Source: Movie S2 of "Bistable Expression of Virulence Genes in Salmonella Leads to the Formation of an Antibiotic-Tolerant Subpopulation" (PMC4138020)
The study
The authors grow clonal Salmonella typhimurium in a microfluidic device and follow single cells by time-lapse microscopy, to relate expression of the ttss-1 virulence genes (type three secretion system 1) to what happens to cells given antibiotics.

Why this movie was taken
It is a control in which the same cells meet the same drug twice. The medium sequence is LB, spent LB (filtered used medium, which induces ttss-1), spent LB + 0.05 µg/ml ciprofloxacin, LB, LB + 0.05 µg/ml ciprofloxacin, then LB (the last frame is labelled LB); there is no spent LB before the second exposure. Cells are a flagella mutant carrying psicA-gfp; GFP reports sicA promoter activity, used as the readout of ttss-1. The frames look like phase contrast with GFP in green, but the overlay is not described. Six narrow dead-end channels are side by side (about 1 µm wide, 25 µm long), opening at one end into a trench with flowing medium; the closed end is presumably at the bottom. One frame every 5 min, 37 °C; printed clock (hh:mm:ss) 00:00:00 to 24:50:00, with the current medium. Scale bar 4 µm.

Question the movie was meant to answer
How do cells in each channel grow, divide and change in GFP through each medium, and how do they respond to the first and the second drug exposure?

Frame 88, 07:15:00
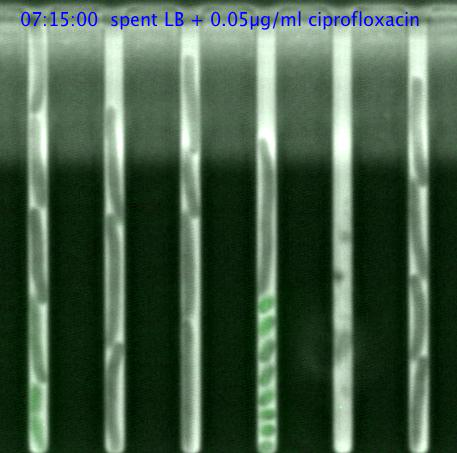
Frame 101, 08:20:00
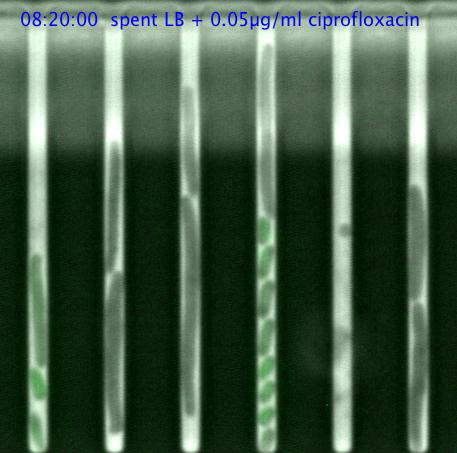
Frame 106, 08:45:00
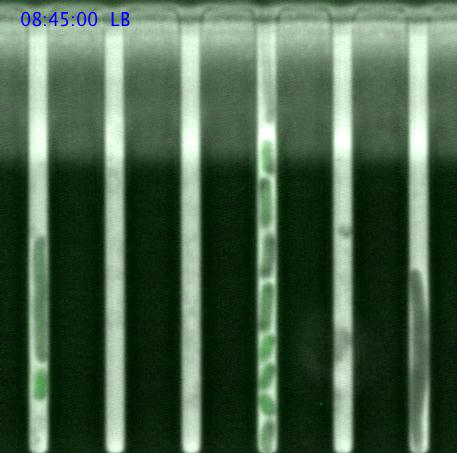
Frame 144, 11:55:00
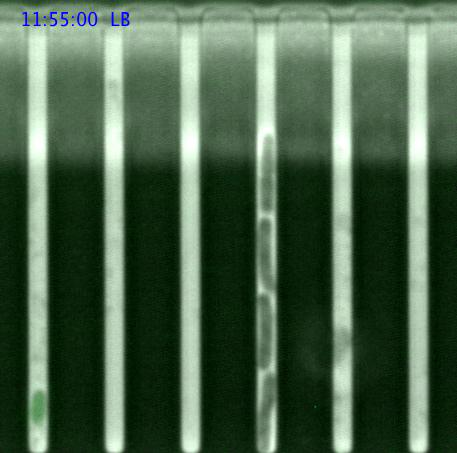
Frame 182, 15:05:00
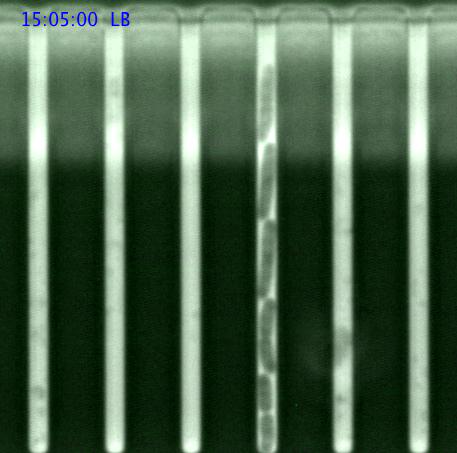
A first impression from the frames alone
Two different ways of dying after the two exposures. Seen: most first-exposure filaments vanish within one frame and leave only faint residue. The last second-exposure filament instead stops elongating about 21:30, keeps its outline for two hours, becomes pale about 23:45 and persists as a mottled body of about 14 µm to the end. Inference: explosive lysis that destroys the envelope may dominate in the first, while the second cell arrests metabolically and leaks inside a retained wall. Growth medium before drug, prophage activity or descent from a recovered cell could explain it; the second case is one filament.

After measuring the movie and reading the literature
Two death forms; second exposure not needed
Some drug-treated Salmonella filaments vanish within five minutes while others stop growing and leave a lasting pale body; in a sister movie three of four dying channels kept such a body after a single exposure, so a second exposure is not needed for it.

The test that the exposure comparison needs, replicate second exposures and drug-naive cells in plain LB with drug, does not exist in these movies: the second exposure is one filament. Nor is there a membrane or prophage marker, so mechanism is untested.

What the first reader saw is largely there. After the first exposure 5 of 6 channels lose all cells, in large stretches that clear between consecutive frames (frames 88-122, with one GFP+ cell clearing at 162), and 0 of 5 keep a filament body. Some upper cells may have been flushed out.

After the second exposure the lower channel-4 filament grows until frame 259, then shortens from 266 to 251 pixels and darkens. Bright gaps open, and by frame 285 three dark pieces lie in line. One frame later the gaps are gone and the body fills its earlier outline. It pales in steps, from 0.466 to 0.538, then to 0.705 of empty-channel brightness. The empty channel is constant. I infer condensation inside a retained envelope, then leakage. The body is about 20 µm by the scale bar, not 14.

Movie S1, one exposure in spent LB at the same dose, limits the interpretation. Of its 4 channels without survivors, 3 keep a pale body to the last frame, and abrupt clearing occurs beside them. The paper's Figure 1A shows another such body. A second exposure, plain LB or descent from a survivor is therefore not required. Movie S5 probably shows both forms too, in sampled frames and kymographs.

Three things count against a wider claim. The main movie alone goes 0 of 5, then 1 of 1. The two movies differ after a first exposure (0 of 5 against 3 of 4), so something varies between experiments. And gap-and-refill is clear in only 1 of 4 retained bodies: S1 channel 5 elongated rather than shortened, and S1 channels 2 and 7 darkened again at times instead of paling steadily. Channel 4 may thus not be the same process as the S1 bodies.

The nearest known result is in E. coli: ciprofloxacin causes condensation with phase-light gaps, growth stops then, and most condensed cells later turn phase-light. Pseudomonas under levofloxacin shows explosive lysis and gradual membrane loss in one population. Prophage lysis genes affect ciprofloxacin killing in Salmonella, untested here. The source paper plots only divisions for this experiment. What remains new is a single Salmonella filament without markers. A bias of death form by exposure, medium or lineage is not excluded, but nothing here establishes it.

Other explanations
1. Exposure number or descent from a recovered cell biases the form. For: 0 of 5 versus 1 of 1 in the main movie. Against: 3 of 4 in S1 after one exposure. As a requirement under 5%; as a bias about 15%, untestable here.
2. Growth medium biases it. For: the main-movie losses at frames 102-107 follow the switch to LB. Against: both forms under the same spent-LB protocol in S1. About 15%.
3. Prophage induction makes the abrupt lyses. For: Gifsy-1 lysis genes affect ciprofloxacin killing of S. Typhimurium (PMC10433948). No test in the movie; about 50% as a contributor.
4. Some vanishings are cells flushed out. Possible near the mouth (frame 259), unlikely for whole-channel clearings with debris.
5. The gaps are true septa. Against: they close in one frame and the single outline returns. About 10%.
6. Focus, lamp or medium-change artefact. Against: empty channel flat; step at 286, label change at 267. Under 5%.

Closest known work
Nearest: PMC8055701 (opened, passages; Nat Commun 2021): in E. coli, ciprofloxacin causes filamentation, then cytoplasmic condensation (phase-light gaps between darkening regions); elongation stops at condensation; about 90% of condensed cells later turn phase-light; condensed and lysed cells do not recover on washout. Same as ch4 frames 259-299. Different: species, dose, and membrane markers there. Left as new: only one Salmonella example, without markers, after a second exposure.
PMC10896071 (opened, passages): levofloxacin on stationary P. aeruginosa gives explosive lysis, filamentation and gradual loss of membrane integrity in one population; lysis not attributed to prophage.
PMC10433948 (opened, passages): Gifsy-1 lysis genes lower survival of S. Typhimurium in ciprofloxacin.
PMC12626290 (opened, passages): TisB and prophage induction in Salmonella; no matching death movie in those passages.
PMC9927147 (abstract opening only): ciprofloxacin killing kinetics in E. coli microfluidics.

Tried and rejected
Second exposure as a requirement (rejected: S1 3 of 4 channels). Illumination or focus drift (empty channel flat). Medium switch as trigger of paling (label change 267, step 286). GFP as the divider: retained bodies and most lysing filaments are both near background in G-R (about 19-25; S1 ch2's 57 at frame 70 is a cell passing that window, since a green cell is visible there at frame 75), so it does not separate the forms. The one-frame detector missed the S1 ch7 clearing near frame 102 seen in the kymograph and the ch4 loss at 259; its counts are minima.

